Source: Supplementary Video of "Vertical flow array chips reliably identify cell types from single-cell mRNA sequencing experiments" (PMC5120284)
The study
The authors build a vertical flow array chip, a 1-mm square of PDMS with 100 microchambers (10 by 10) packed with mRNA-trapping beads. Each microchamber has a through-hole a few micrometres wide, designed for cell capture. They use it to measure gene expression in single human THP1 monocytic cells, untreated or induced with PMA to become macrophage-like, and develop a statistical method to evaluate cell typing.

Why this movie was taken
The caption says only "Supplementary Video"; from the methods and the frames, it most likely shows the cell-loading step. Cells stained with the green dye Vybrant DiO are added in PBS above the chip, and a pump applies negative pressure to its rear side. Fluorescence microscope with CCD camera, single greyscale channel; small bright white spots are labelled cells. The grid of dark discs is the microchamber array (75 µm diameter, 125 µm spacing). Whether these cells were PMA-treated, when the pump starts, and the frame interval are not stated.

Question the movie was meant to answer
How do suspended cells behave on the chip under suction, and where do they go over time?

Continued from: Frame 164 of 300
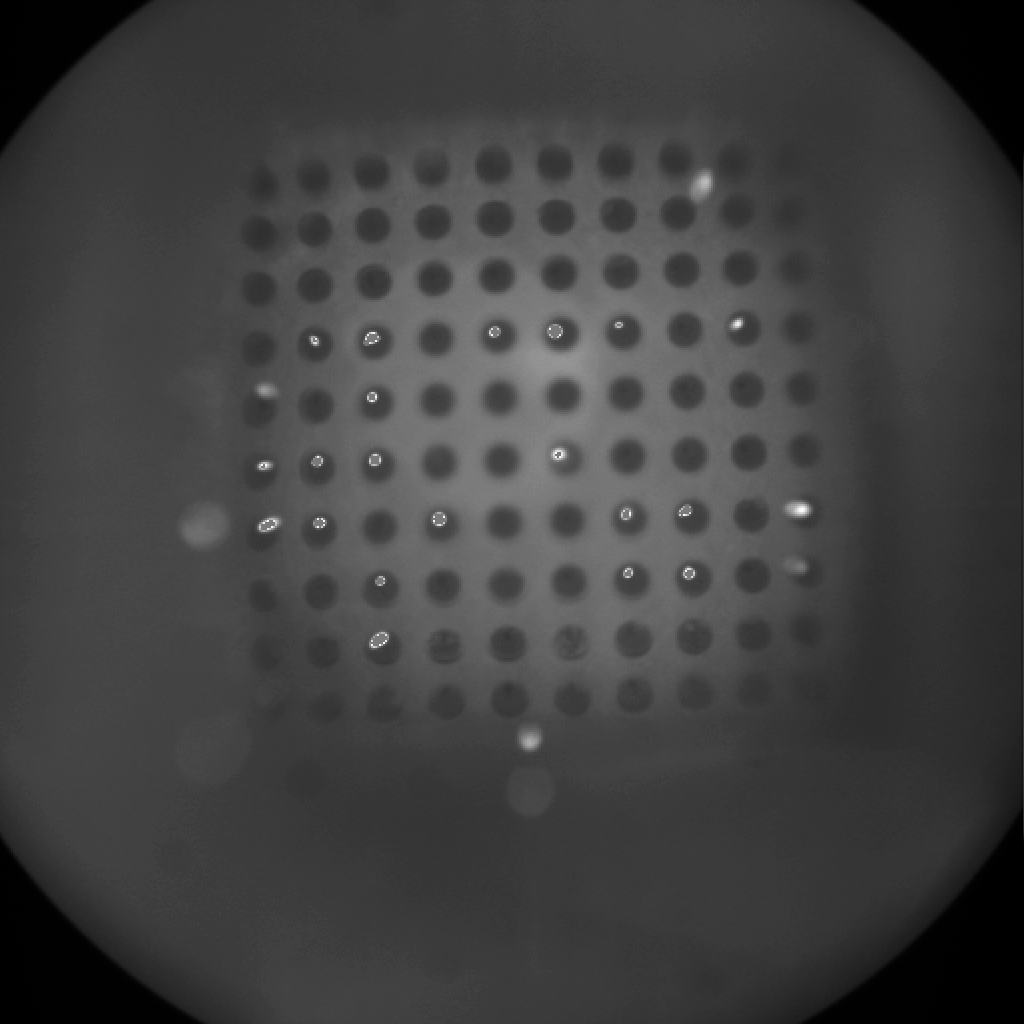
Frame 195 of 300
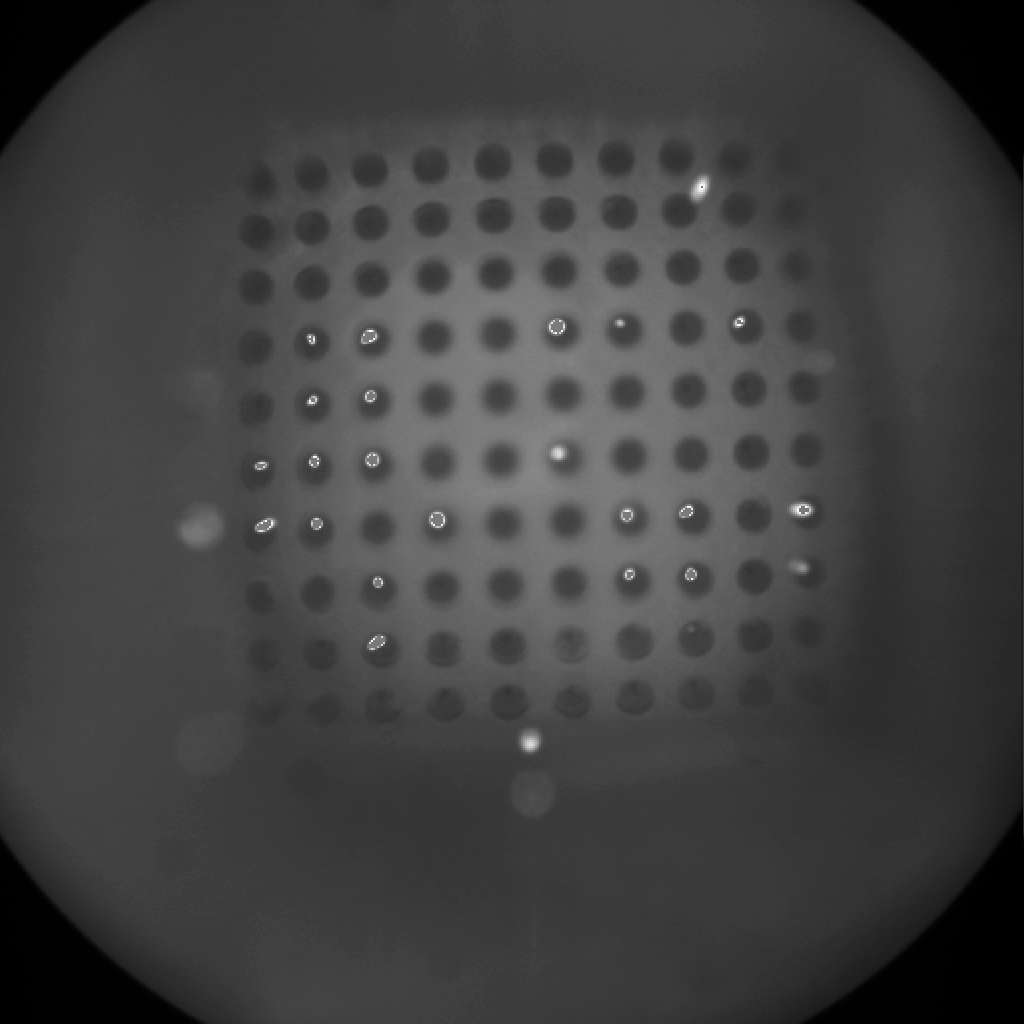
Suction adds one THP1 cell and loses another, so the array gains nothing over this interval. The blurred cell at the fifth-row left edge sharpened, bypassed the edge chamber and travelled roughly 90 µm inward to the next open chamber, where it has stayed since about the middle of the interval. In the row above, a central held cell vanished almost at once: still sharp and full-sized in one frame, it was a faint smear in the next, while its immediate neighbour stayed sharp. It probably squeezed through its hole, though rupture remains possible, and here there was no visible compaction beforehand. The glow near the earlier loss faded, as expected if the cell or its dye moved away.

The compacted sixth-row cell I flagged is still there, but it has become a dimmer, soft spot beside sharp neighbours, so it is probably sinking partway through its hole. A small fourth-row cell dimmed too. Most other cells hold firm, suggesting that cell size, stiffness or hole width sets retention. Edge cells sharpened as the array spread slightly again, which fits chip bowing or refocusing.

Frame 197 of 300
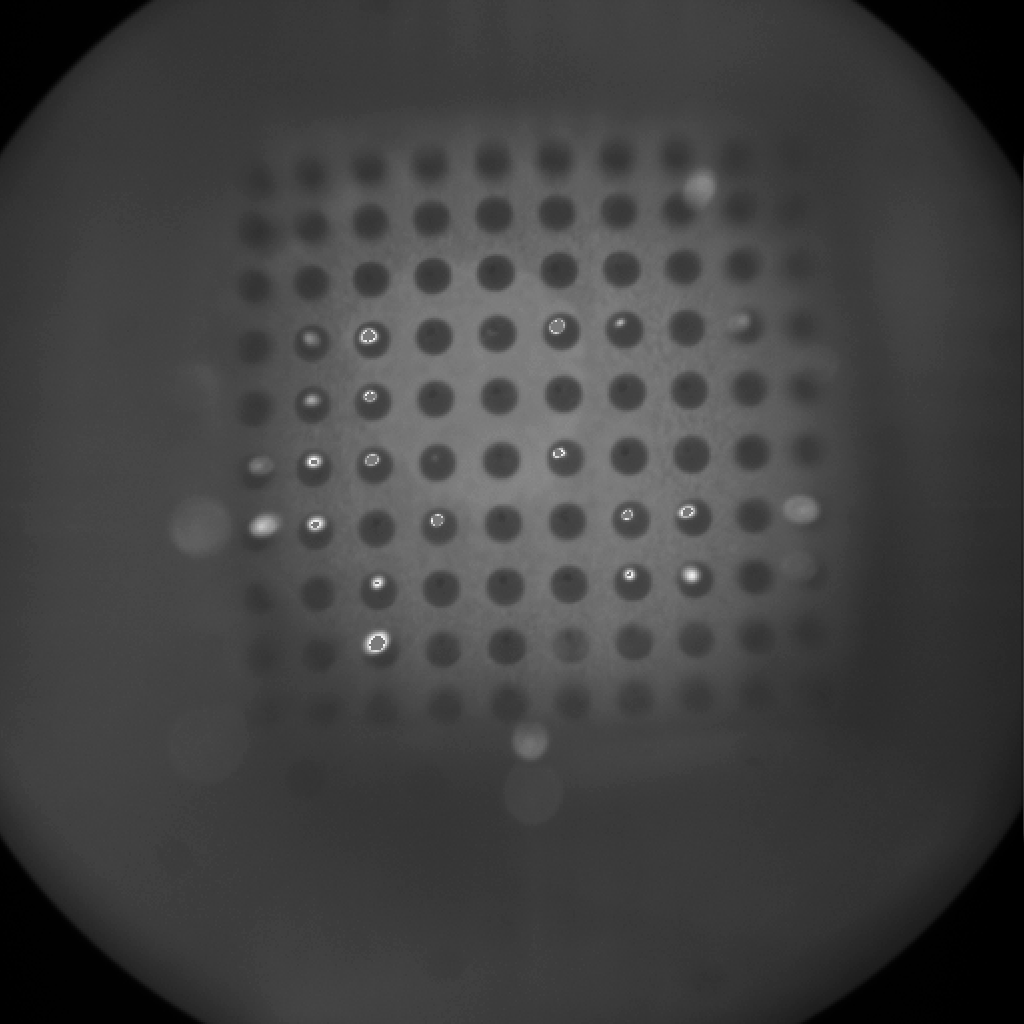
Suction neither adds nor visibly removes a THP1 cell over these two frames: every cell held in a chamber keeps its place, and no new one arrives. What changes is focus. Central chambers and their cells sharpen, while cells at both side edges, and the stationary bodies outside the array, broaden and dim together. Because the surroundings blur too, refocusing explains this better than the chip moving alone, while the opposite change at centre and edge still suggests a bowed array.

The sixth-row cell I read as sinking through its hole has become compact and bright again without moving, so that softening was mostly defocus and its loss is no longer clearly imminent. The small fourth-row cell stays much dimmer than its neighbours even in better focus, so it may be partly through its hole, or simply small or lightly stained. Faint specks are visible in two otherwise empty central chambers, both of which lost a cell earlier. They are probably dyed membrane left at the hole or among the beads, although most chambers that lost a cell show no such speck.

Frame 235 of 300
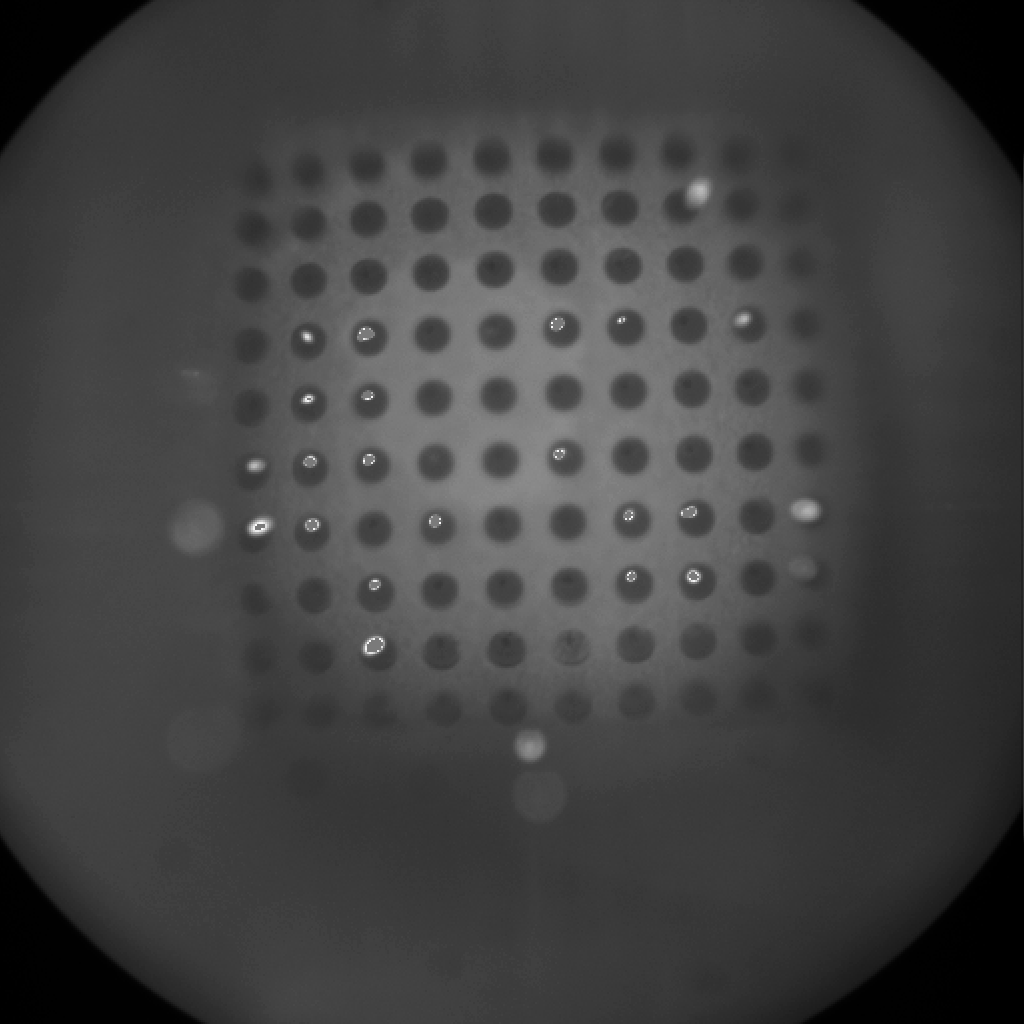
Suction has reached a quiet phase, in which the THP1 cells already lodged stay lodged: about 20 cells or small clumps keep their places in the array, none squeezes out, and no new one arrives. The earlier losses may therefore have removed the cells most easily pulled through, leaving those large or stiff enough to bridge their holes. Most chambers remain dark and empty, so capture is probably limited by too few cells nearby rather than by too few open holes, though weaker suction would look similar.

Focus returns toward the array's edges, and side cells sharpen. Meanwhile the array spreads by about 1.4%, although it also spread slightly when focus last jumped the opposite way, and the bodies outside it move out less. Slow bowing or stretching of the PDMS under suction is therefore likelier than refocusing alone, though optical distortion by the fluid above is possible. The fourth-row small cell brightens at its core but stays tiny, so defocus explains part of its dimness, and partial passage remains possible. The specks in empty central chambers fade with the focus change, but because both chambers lost a cell, membrane debris remains the likelier reading. The upper-right body shifts slightly inward, too little to show capture.

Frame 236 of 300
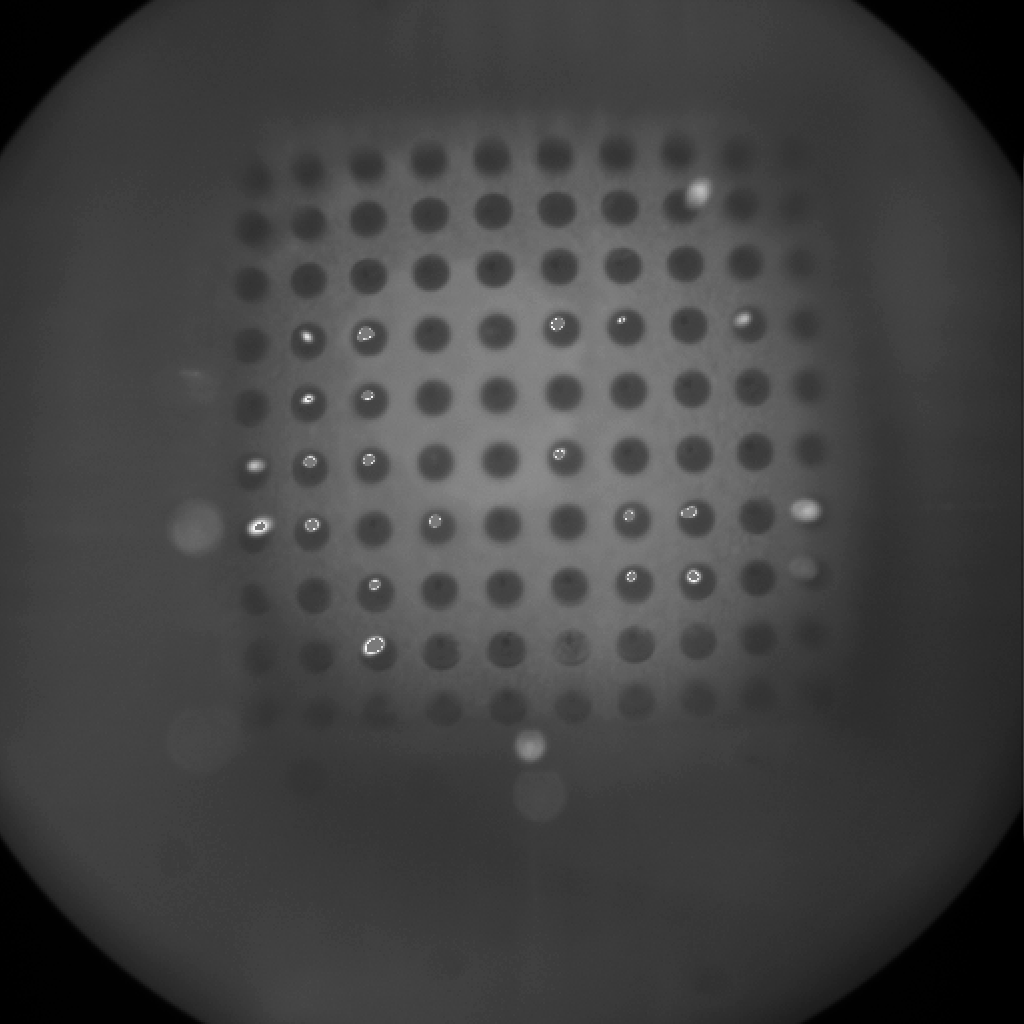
The captured THP1 cells did not visibly change over this single frame: each lodged cell or small clump keeps its place, none squeezes through, and no new cell arrives. The small fourth-row cell, the one most suspected of slipping through its hole, is unchanged in size and position, so any passage is either stalled or too slow to show here. The upper-right body also stays at its chamber's rim, giving no support to the idea that its earlier inward shift was the start of capture; it may be stuck to the PDMS or exposed to only weak inflow.

Earlier streaking captures covered tens of micrometres within a frame or two, so such a fast entry would have shown, whereas a slow creep would not. This stillness fits cells held at their holes, but cells left resting there under weaker suction would look the same.

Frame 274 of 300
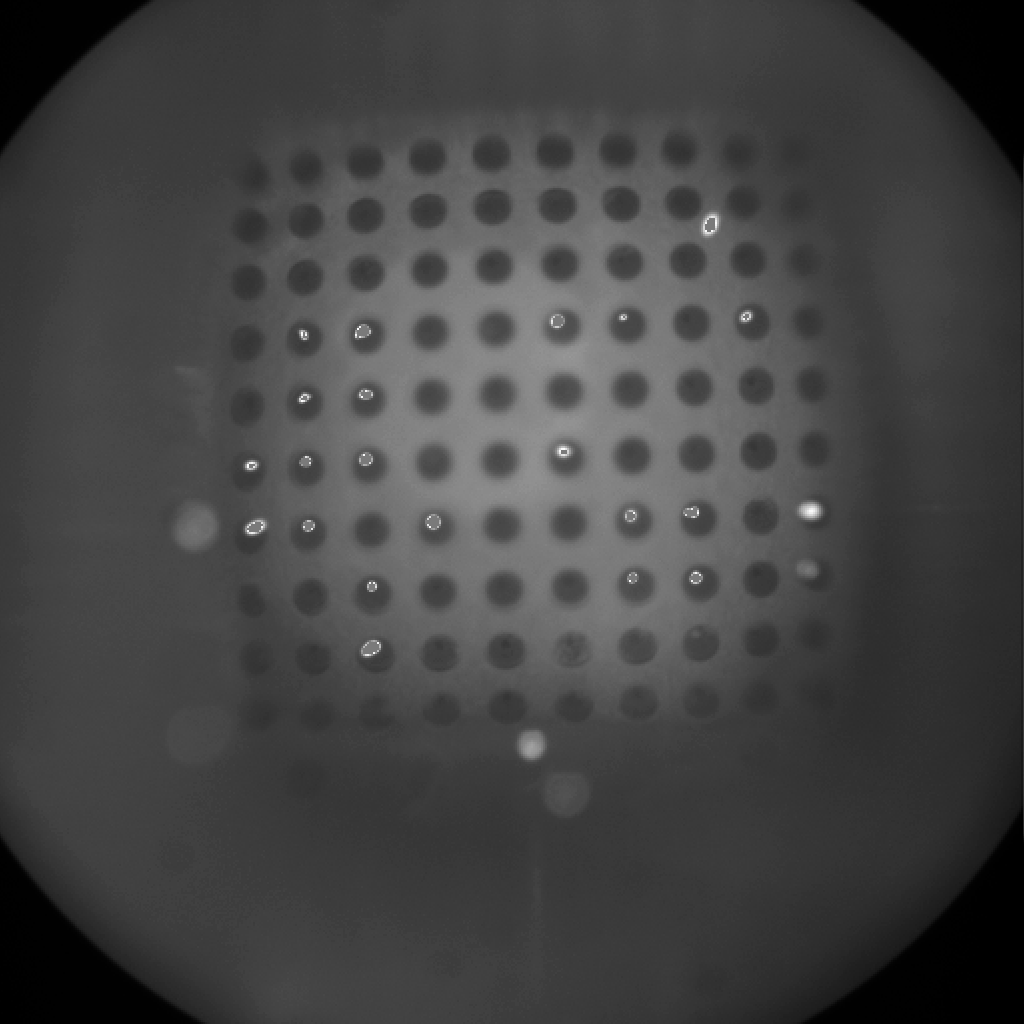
Suction is probably still drawing fluid across the chip. The upper-right THP1 cell or small clump left its chamber rim and travelled about 70 µm down the array, slowly at first and then faster, into the gap between the second and third rows. This corrects my suggestion that it might be stuck. It slid past the nearby second-row chamber, so its speeding up may mean it is entering the inflow of an open third-row chamber, but it is not captured yet. Below the array, one of the two bodies I called stuck drifted about 50 µm sideways, so it is probably a suspended cell; its neighbour stayed put.

All lodged cells remain and none was added. The central sixth-row cell became a bright core with a halo and shifted slightly inward in its chamber, while nearby held cells kept their rings. Defocus alone explains that poorly. It may be deforming into its hole, as lost cells compacted before vanishing, but it is still held.

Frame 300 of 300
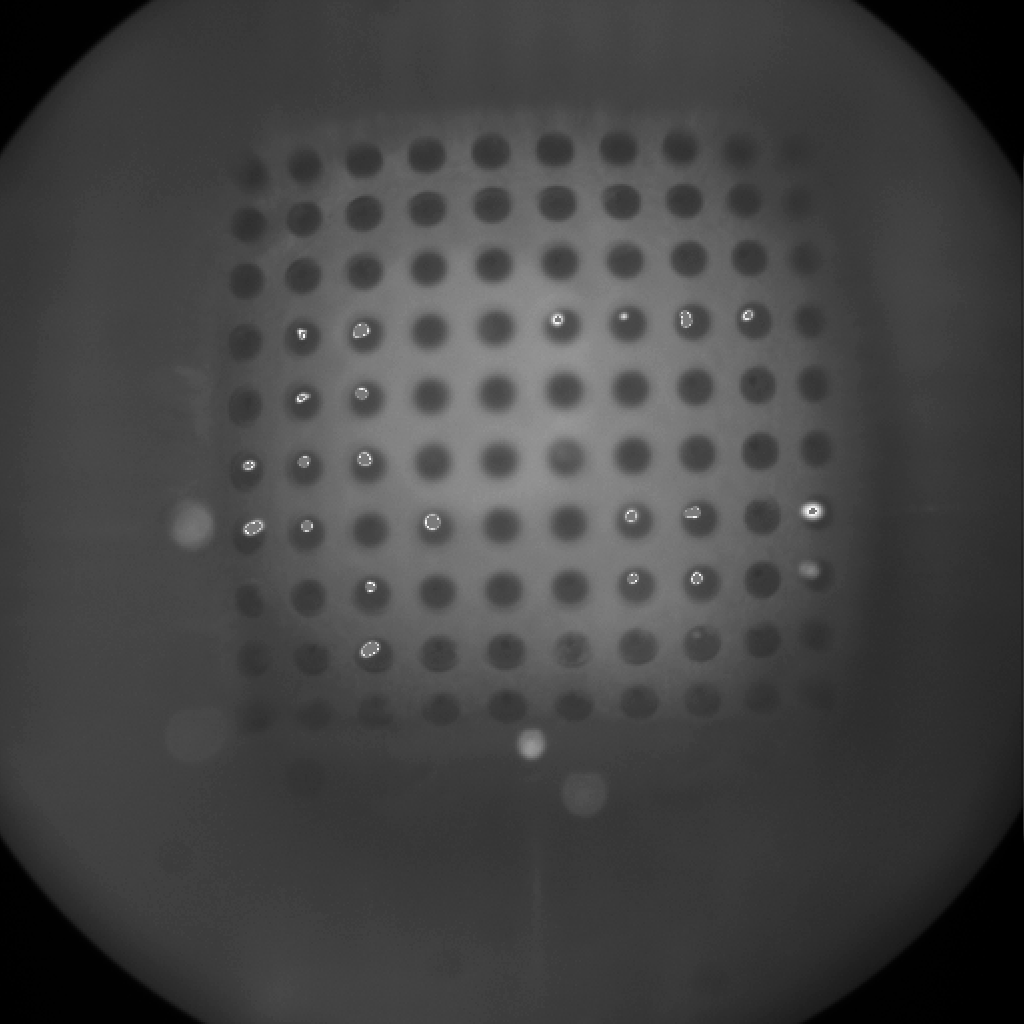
Suction is still on at the end: it seats one THP1 cell or small clump and apparently takes another. The upper-right body did not enter a third-row chamber, as I had suggested. It slid between two open ones, sped up, streaked into the empty fourth-row chamber and held there, so an open hole captures only what comes close enough to its inflow.

The compacted central sixth-row cell was lost, supporting compaction as a warning sign. It blurred as a second soft spot appeared beside its chamber, then both faded, leaving a lasting haze that makes this chamber paler than its neighbours. It probably squeezed through or broke up, leaving dyed membrane among the beads; the outside spot may be a fragment or material beneath the chip.

A central fourth-row cell is now compacting similarly but remains held. Roughly a fifth of chambers end with cells or clumps, so loading is selective, partial and sometimes reversible.

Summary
Suction from behind the chip probably draws PBS through each chamber's narrow hole, and drag carries suspended THP1 cells until a hole stops them. DiO marks only the cells' membranes and positions. No frame interval is given, so times are frame numbers.

Through frame 5, four bright cells or clumps sat still. Chambers began darkening individually by frame 12, and about thirty were dark by frame 17, probably as fluid replaced air or drained. The first likely capture came by frame 20. By frame 24 cells were streaking into darkened chambers, and by frames 42–59 others converged and descended from the surrounding fluid. Delivery slowed by frame 126, and the last pale upper chambers had darkened by frame 164.

Most captured cells stayed, but up to about frame 92 roughly nine others vanished within a few frames of reaching open chambers or their rims, and four held ones were lost between frames 126 and 300. About 22 chambers held visible cells or clumps at both frames 195 and 300, despite one late gain and one loss. Much of the softening and sharpening was focus change, not cell behaviour; the array also spread steadily, by about 11% from frame 42 to 300, probably because the PDMS bowed or stretched, though optical distortion is possible.

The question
The movie answers this partly. It clearly shows that cells travel passively toward darkened chambers and stop at similar, slightly off-centre points, where empty chambers in focus show a small dark spot, probably the hole: frames 20–29 show the onset, frames 42–59 convergence, and frames 126–300 prolonged holding. Some cells skirt occupied chambers for open ones, as in frames 35–37 and 88–126, which suggests that trapped cells divert flow. Others bypass open chambers or disappear after entering them.

It cannot show whether lost cells passed through their holes or ruptured, because the space beneath the chip is not imaged. Pump timing, cell counts per bright spot, viability and PMA state are also unknown, so single-cell capture is not proven.

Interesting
Three of the four held cells that were lost compacted before vanishing; the fourth went within one frame without warning. The central sixth-row cell left a haze by frame 300, and two other chambers that lost cells kept a bright speck. Cells may have squeezed through or ruptured, so soft cells could be under-sampled or leave RNA behind. Confidence is moderate for the sequence, low for the mechanism. Imaging from below with a viability dye, at graded suction and with untreated and PMA-treated cells, would test this.

All final occupants lie in rows four to nine, while the upper three rows stayed empty; about 16 of the 22 occupied chambers were among the 37 that were dark by frame 20. Early flow may claim the limited cell supply, though starting positions could explain it. Confidence is high for the pattern, low for the cause. Pre-wetting every chamber and tracking beads would test it.

Rapid losses on arrival cluster before about frame 92, and one sixth-row chamber let two cells go (frames 36 and 84). Suction may have been stronger early, the early cells smaller, or that hole wider. Confidence is moderate for the pattern, low for the cause. Measuring each hole and the pump pressure alongside cell size would separate these.

